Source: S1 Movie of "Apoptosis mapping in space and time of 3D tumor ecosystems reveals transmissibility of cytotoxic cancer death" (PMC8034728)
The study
The authors grow human cancer cells in 3D collagen gel inside microfluidic chips, alone or with T cells or fibroblasts, with or without the chemotherapy drug doxorubicin. They develop software, STAMP, that tracks the cancer cells and records when and where they die by apoptosis.

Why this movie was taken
It is the no-drug control for the doxorubicin experiment. MDA-MB-231 cells (human triple-negative breast cancer line) are cultured alone in the central chamber of the chip. Single panel: transmitted light (grey) overlaid with two fluorescence channels. Red is CellTrace Yellow, a live dye loaded into the cancer cells before seeding. Green is CellEvent Caspase-3/7, a reporter of caspase activity (apoptosis) added to the medium. 5X objective, 37°C, 5% CO2; one image per hour for a planned 72 h (71 frames in this file). No clock or scale bar is printed.

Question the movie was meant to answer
Without drug, how often, when and where do the cancer cells show caspase activity over the recording?

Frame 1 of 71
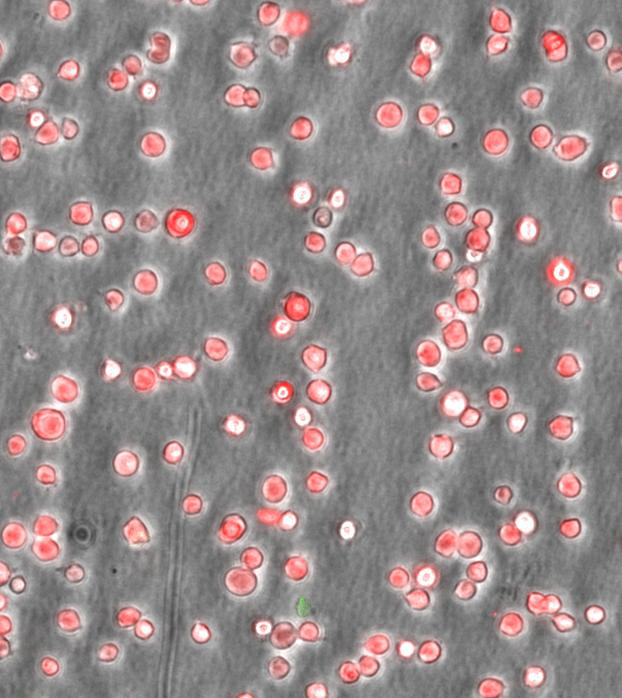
MDA-MB-231 is a mesenchymal breast cancer line, known from other work to spread, migrate and divide in collagen, though soft-fibred gels keep it round and non-invasive (PMC6853323). CellTrace Yellow binds covalently to amines on the cells' proteins, so it stays inside and is shared between daughters at division. CellEvent is a DEVD peptide joined to a DNA-binding dye. Executioner caspases-3 and -7 cut the peptide, and the freed dye then lights up on DNA. Signal therefore reports caspase activity, which usually but not always kills (PMC9942801). With no drug, T cells or fibroblasts present, the movie probes baseline death, which could come from seeding damage, failed adhesion, faulty mitosis or imaging stress.

The cells look recently embedded: nearly all of the roughly 150 are still round, single or in small clumps, and only a few have angular or pointed outlines, probably early protrusions gripping the matrix. Touching pairs may be sisters or cells seeded together; one frame cannot tell. Dye load varies between cells, and some sit out of focus, as expected in a 3D gel.

Caspase activity is almost absent. The one clear CellEvent signal is an irregular body beside a small cluster, with no evident CellTrace, perhaps the remains of a cell that died before recording, or debris. One angular cell has a faint tint at its edge, too weak to call. Most of the population thus starts caspase-negative.

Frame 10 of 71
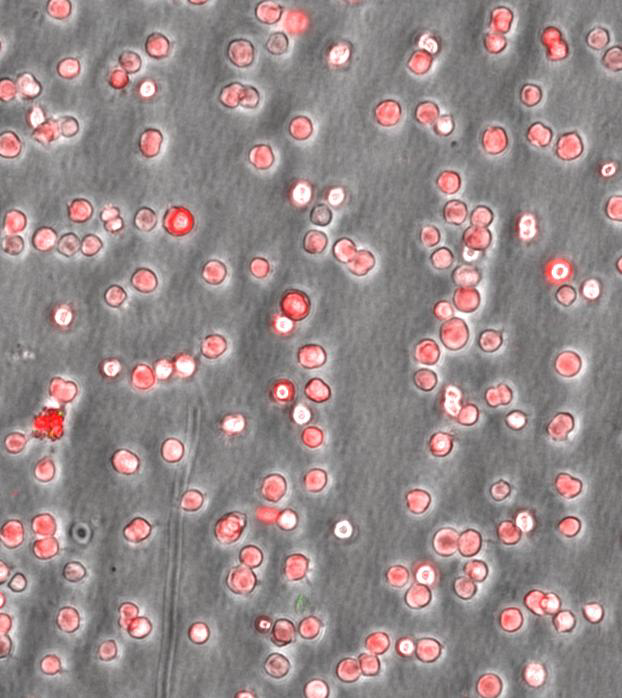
One cell has now gone through apoptosis, and the rest of the population stays essentially caspase-negative. The dying cell is the unusually large one at the left. It is smooth for the first few hours, indents at frame 4, is lobed at frame 5 and knobbly by frame 7. By frame 9 it has collapsed into a compact, fragmented mass with concentrated CellTrace and specks of CellEvent, and it stays that way. In apoptosis generally, caspase cleavage of ROCK1 is needed for forceful contraction and blebbing (PMC8087448). Here the deformation precedes visible CellEvent, perhaps because the reporter needs time to accumulate. Its size suggests a polyploid or mitotically stalled cell, so failed division is a plausible but unproven trigger.

Elsewhere cells lobe and reround without CellEvent. The most informative is the angular cell that began with a faint tint: it rounds up at frame 2, pinches into two lobes from frame 3 to about frame 8, then becomes one rounded cell again, and its tint disappears. That fits cortical contractility or an abandoned division better than completed division. A weak, passing caspase pulse is possible, but the tint was too faint to establish it. Many early angular outlines have rounded, so they were not stable spreading. The cell-free CellEvent body is fading, consistent with old remains or debris.

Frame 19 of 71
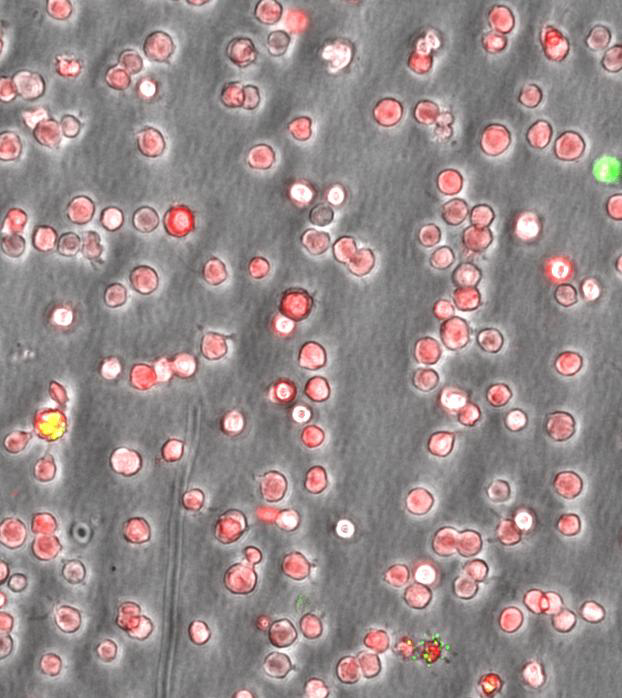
Apoptosis now reaches four more cells, by visibly different routes. The large first cell fills with CellEvent between frames 13 and 19, hours after its collapse, so strong signal trails death there. Near the bottom, one cell starts blebbing at frame 16, breaks up by frame 17 and has CellEvent on its fragments at frame 18. Its small touching neighbour, intact at frame 17, crumples at frame 18 and gains specks itself, so these two deaths are linked in place and time; shared damage, a signal from the dying cell or chance could all explain it. Another shrinks and concentrates its CellTrace at frames 13-14, then shows CellEvent about four to five hours later. The cell at the right edge differs: it swells and pales at frame 11, then by frame 13 glows evenly with no evident CellTrace. That probably means its membrane leaked soon after caspase activation (secondary necrosis), though a swollen cell with nonspecific dye uptake is possible. Apart from the touching pair, the deaths are scattered.

Most cells remain caspase-negative. They are also enlarging, by about 15% in median diameter since the start, and several begin probing the collagen with thin protrusions. One neighbour of the first dead cell becomes a spindle and another tapers, which fits adhesion and early migration. Vigorous blebbing still reverses: one cell lobed at frame 10 is round at frame 11, so blebbing alone does not mark death.

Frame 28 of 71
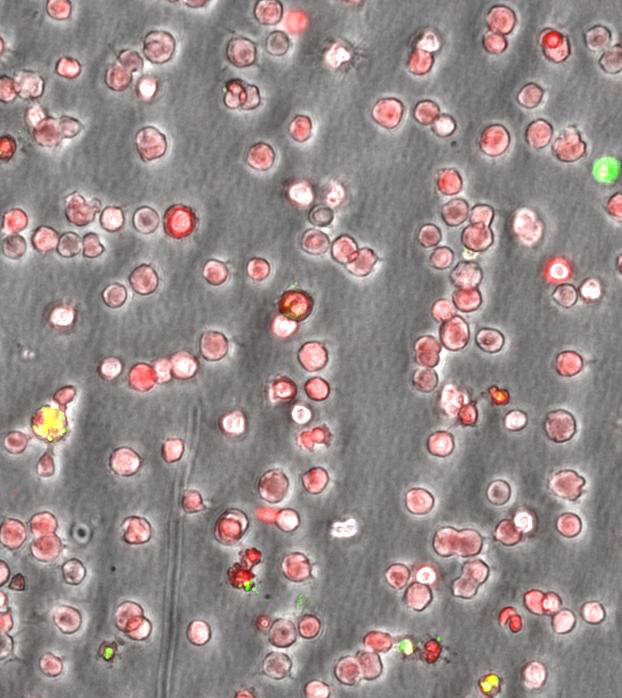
Baseline apoptosis continues at a similar pace: about four or five cells newly turn on CellEvent in these nine hours, against four in the previous nine, and most of the population remains negative. The usual order is condensation, then reporter signal. One cell near the lower left and one right of centre shrink at frames 20-21 but show CellEvent only around frames 24-25, so the caspase product probably takes hours to accumulate. In other cells too, a DEVD reporter of this kind lagged behind annexin V (PMC5261025). A small cell attached to a large partner crumples at frames 22-23; the large one roughens at frame 24, shrinks over the next hours and carries CellEvent specks by frame 26. Their near-synchrony suggests sisters or one incompletely divided cell, but local signalling is possible. The small neighbour of the earlier fragments now fills with CellEvent while its CellTrace fades, probably from leakage.

A brightly loaded central cell becomes speckled only by frames 27-28, without having shrunk. Several shrunken cells remain unlabelled, including one toward the lower right that pinches into two lobes at frame 21 and condenses by frame 23. Meanwhile, an upper cell blebs violently at frame 23 and is round at frame 24, smooth by frame 25. The first dead cell's neighbours change shape but hardly travel, weakening my migration reading.

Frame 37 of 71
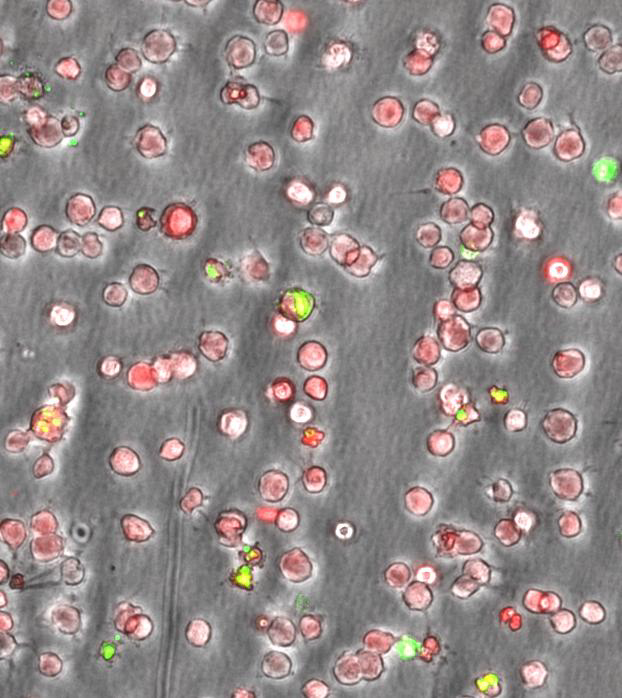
Baseline apoptosis picks up: about seven or eight cells or fragments newly show CellEvent, scattered through the gel, while most cells stay negative. Two follow a similar course. One left of centre is intact at frame 30, fragmented by frame 31 and CellEvent-positive by frame 34. The pale cell beside the heavily loaded upper-left cell shrinks around frames 33-35 and is positive by frame 36. A few hours from collapse to detectable reporter is thus common, though a lobed central cell condenses by frame 31 and lights up only about five to six hours later. At least two bodies shrunken since about frames 23-27, near the left edge and toward the lower right, are still unlabelled, so some lags are much longer.

The central cell had rerounded at frame 29 before collapsing, so recovery from blebbing does not guarantee survival. Two others bleb at frames 31 and 35 and are smooth again within two hours, without CellEvent.

The small attached partner of the lower dying cell is positive from about frame 33, supporting linked fates. CellEvent shrinks to patches in the first dead cell, which leakage, DNA breakdown or bleaching of the reporter could produce. The small dead neighbour near the bottom glows diffusely with no evident CellTrace, which fits secondary necrosis.

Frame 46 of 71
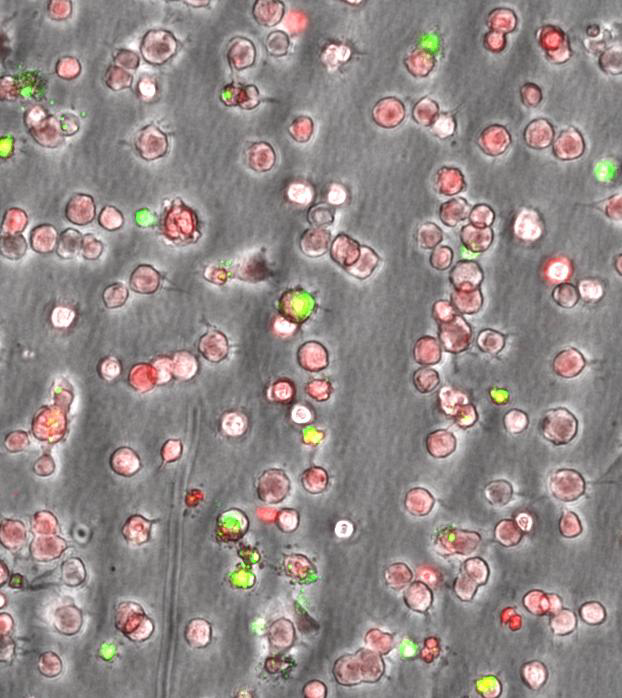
Baseline apoptosis keeps rising without drug, with roughly eight or nine cells or fragments newly showing CellEvent, and it now looks partly clustered. Four cells around the earlier fragments near the bottom die within a few hours of each other. Shared poor matrix contact or signals from dying neighbours could explain this, but so could chance.

Their courses differ. The lobed cell above the fragments shows a CellEvent speck at frame 39 that spreads through it by frame 45, within a pale, swollen outline. Its right-hand neighbour blebs violently at frame 40 and shows patches of reporter by frame 43. A small body swells and lights up by frame 40, then dims while its CellTrace disappears, probably as its membrane leaks.

Reporter lag is widening. The body near the left edge, shrunken since frame 27, turns positive only at frames 43-44. A cell left of centre condenses by frames 43-44 and carries just a trace of CellEvent. The large, heavily loaded cell at upper left starts blebbing at frame 46; its fate is open, since one central cell blebs at frames 41-43 and recovers, while another turns lobed at frames 40-41 and stays so. Survivors keep growing without visibly dividing, now about a quarter wider than at the start. A few extend thin processes, and one near the bottom spreads into a wedge, so matrix adhesion continues alongside death.

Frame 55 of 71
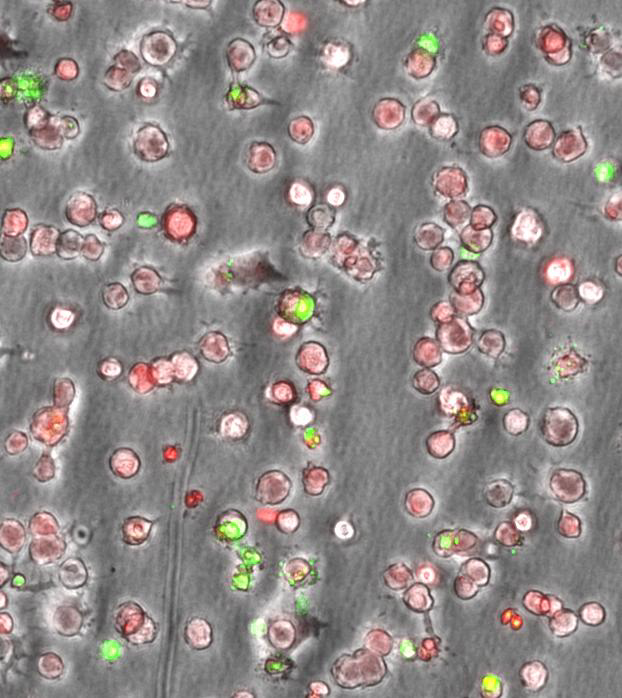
Baseline apoptosis continues without clearly accelerating: about four or five sites newly turn on CellEvent, well apart in the gel, so the earlier clustering does not become the rule.

Reporter lag now looks extremely variable. The right-hand cell is intact at frame 47, breaks into blebs at frame 48 and carries a CellEvent speck by frame 49. By contrast, the two-lobed body toward the lower right, one cell that pinched and condensed by frame 23, gains signal only from frames 49-50, about a day later. The central cell lobed since frames 40-41 is another delayed case, with clear signal around frame 50. A tailed cell left of centre retracts its process at frame 48 and condenses by frame 51, yet remains negative. The shrunken body below it has shown only faint, fluctuating CellEvent. Slow accumulation could still explain both; caspase-independent death is possible for the first.

Signal is not steady either. A positive cell right of centre fades while keeping its shape, then condenses at frames 53-54 and brightens again. The old cell-free body also regains CellEvent beside freshly dying cells, perhaps by binding dye they release, so brightening need not mean a new death.

The heavily loaded upper-left cell is smooth by frame 49 and still negative, so its blebbing reversed. A central pair starts blebbing at frame 55, outcome open. Survivors extend processes toward dying bodies, perhaps just matrix probing. A flattened cell spreads around CellEvent-positive remains; engulfment is conceivable, but overlap would look the same.

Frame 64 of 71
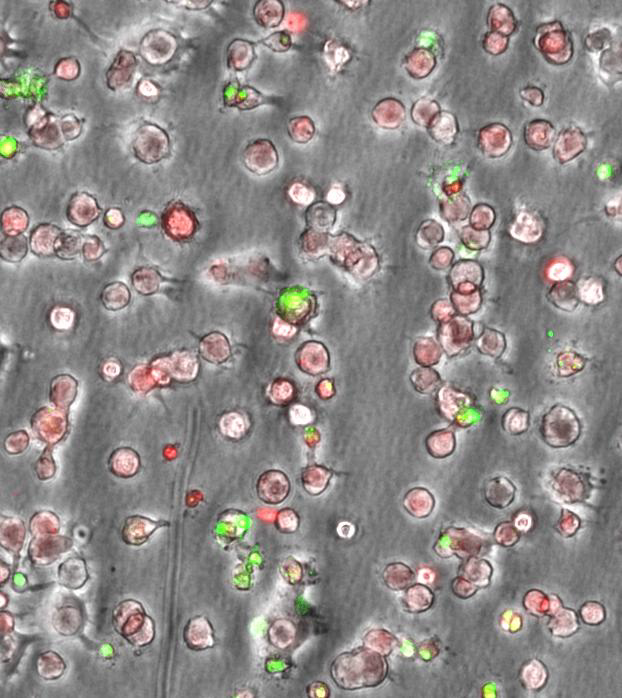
Baseline apoptosis continues at a modest pace, with about five or six sites newly positive, some only faintly. The top cell of the right-hand column runs a fast course: it is still whole at frame 59, sheds CellEvent-positive specks at frame 60 and has shrunk to a fragment by frame 61, so signal can accompany collapse. At the other extreme, the cell near the bottom that fragmented at frame 17 develops a bright CellEvent core only around frames 62-64. The shrunken tailed cell left of centre is still negative 13 hours after condensing, while the body below keeps a weak speck.

Some signals are weak or passing. A small upper-right cell blebs, shows CellEvent at frames 56-58 and then loses it. Another near the top carries a faint patch from frame 58 yet has a process at frame 64. The tinted, once-angular cell left of centre turns more evenly tinted and still extends a process at frame 63. Cells can survive limited caspase activity in other work (PMC9942801); overlap or autofluorescence could mislead here.

Several corpses brighten around frames 57-58 and dim together by frame 60, while CellTrace falls across the field, so an imaging shift is as likely as membrane rupture.

The central pair's blebbing reverses by frame 57, while a cell at the lower right blebs at frame 64, outcome open. A central survivor sends a process to the dying body above and keeps it there. Specks on the flattened cell fade, so engulfment remains unproven.

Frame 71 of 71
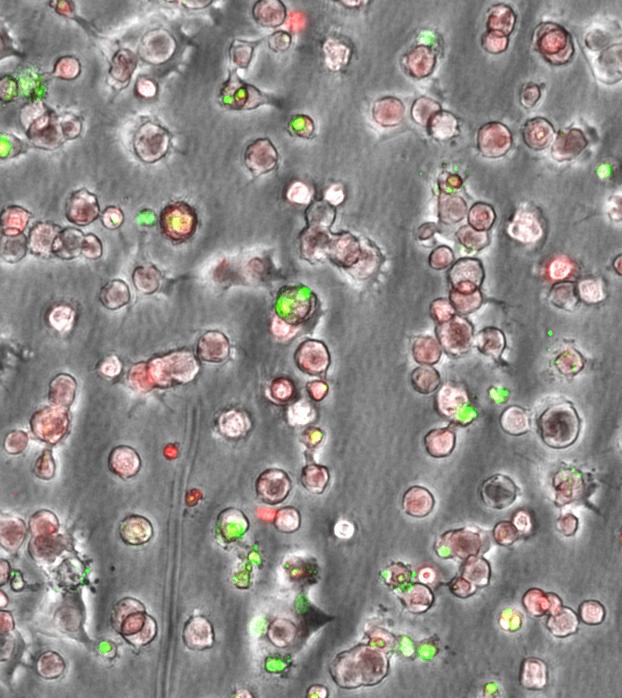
Baseline apoptosis continues to the end, with about six cells newly CellEvent-positive in seven hours. The blebbing cell at the lower right gains specks at frame 67 and patches by frame 70, so this time blebbing ended in caspase activation. A round cell above centre is intact at frame 68, condensed with faint CellEvent at frame 69 and brightly labelled at frame 70, so here reporter and collapse nearly coincide. The heavily loaded upper-left cell, smooth after its earlier blebbing, darkens at frame 65 and turns positive from frame 66 while still compact, so its recovery probably only postponed death. Two others break up with CellEvent specks: one by the lower-right cluster, from frame 67, and a pale one at lower left, which collapses at frame 69 and shows reporter at frame 71. A further cell beside older remains near the bottom condenses around frame 67 and gains signal at frames 69-70.

A cell in the right-hand column collapses at frame 70, still negative, but one hour is too short to call it caspase-independent. The tailed cell left of centre stays dark 20 hours after condensing, while the shrunken body below it strengthens slightly. Caspase counts may therefore miss or misdate some deaths. The tinted, once-angular cell is round, evenly and weakly labelled, and has not collapsed.

Survivors still adhere: the flattened cell extends a broad process. Deaths spread over nearly three days argue against seeding damage alone; cumulative culture or imaging stress is possible.

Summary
MDA-MB-231 cells sit in collagen, keeping their dye and showing little executioner caspase activity, until individual cells fail and dismantle themselves. At the start nearly all are round and CellEvent-negative. The first death is an unusually large cell that deforms from 3 h and collapses with the first reporter specks by 8 h, filling with CellEvent between 12 and 18 h. Five cells are positive by 18 h, and deaths then continue to the end at 70 h.

The common course is blebbing or shrinkage, then CellEvent, often then fading, with a lag from an hour or less to about a day. Caspase-driven contraction probably shapes the collapse, and slow reporter accumulation probably explains some of the lag. Some corpses swell and lose CellTrace, which fits secondary necrosis. Blebbing is not itself death, since several cells become smooth again, though at least two that recovered later turned caspase-positive. Most cells stay CellEvent-negative. Cells that can be followed widen by about a quarter by 45 h without a visible division; from about 18 h some extend processes, and from about 40 h a few flatten or spread.

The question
The movie answers this partly. Without drug, roughly 40 cells or fragments turn CellEvent-positive, about a quarter of the roughly 150 cells at the start. These are visual estimates, and fragments may be counted twice. Onset is rare at first (five cells by frame 19), rises to about four to nine per nine hours through frame 46, stays near four to six through frame 64, then gives about six in the last seven hours. There is no single wave. Deaths occur throughout the gel, with one touching pair at frames 16-18 and one local group near the bottom around frames 38-46 that could be chance. In the companion doxorubicin movie the CellEvent-labelled area is similar at 35 h but about 2.4 times larger at 70 h, assuming equal display scaling; one field of each cannot test the difference. Exact rates and cause remain unresolved, because reporter lag, fading, possible reporter bleaching and unlabelled collapses blur the timing.

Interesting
1. Reporter onset is a poor clock for death. Signal accompanies collapse in some cells, yet a cell condensed by frame 23 lights up only at frames 49-50, and a tailed cell condensed by frame 51 is still negative at frame 71. The last may have died without executioner caspases, but long lag remains possible. Moderate confidence. Test with a membrane-integrity dye, annexin V and a caspase inhibitor.

2. Weak or passing CellEvent does not always end in visible collapse. A cell left of centre pinches in two early, becomes one cell again, then is weakly tinted from about frame 57 while still extending a process; the first dying cell loses CellEvent yet keeps CellTrace and a rounded outline. Sublethal caspase activity or recovery (anastasis) is possible, as seen in other cells (PMC9942801), but bleaching of the reporter (PMC5261025), autofluorescence or an overlapping neighbour could mislead. Low confidence. Test with confocal stacks, a nuclear marker and a lineage reporter of past caspase activity.

3. Median cell diameter rises by about a quarter between frames 1 and 46, which would roughly double the volume of a sphere, and I saw no clearly completed division. The cells may be growing while arrested or becoming polyploid, although flattening, swelling and focus could contribute; falling CellTrace mixes dilution with bleaching. Moderate confidence in the enlargement, low in its cause. Test with a FUCCI cell-cycle reporter, DNA-content measurement and chips imaged less often.

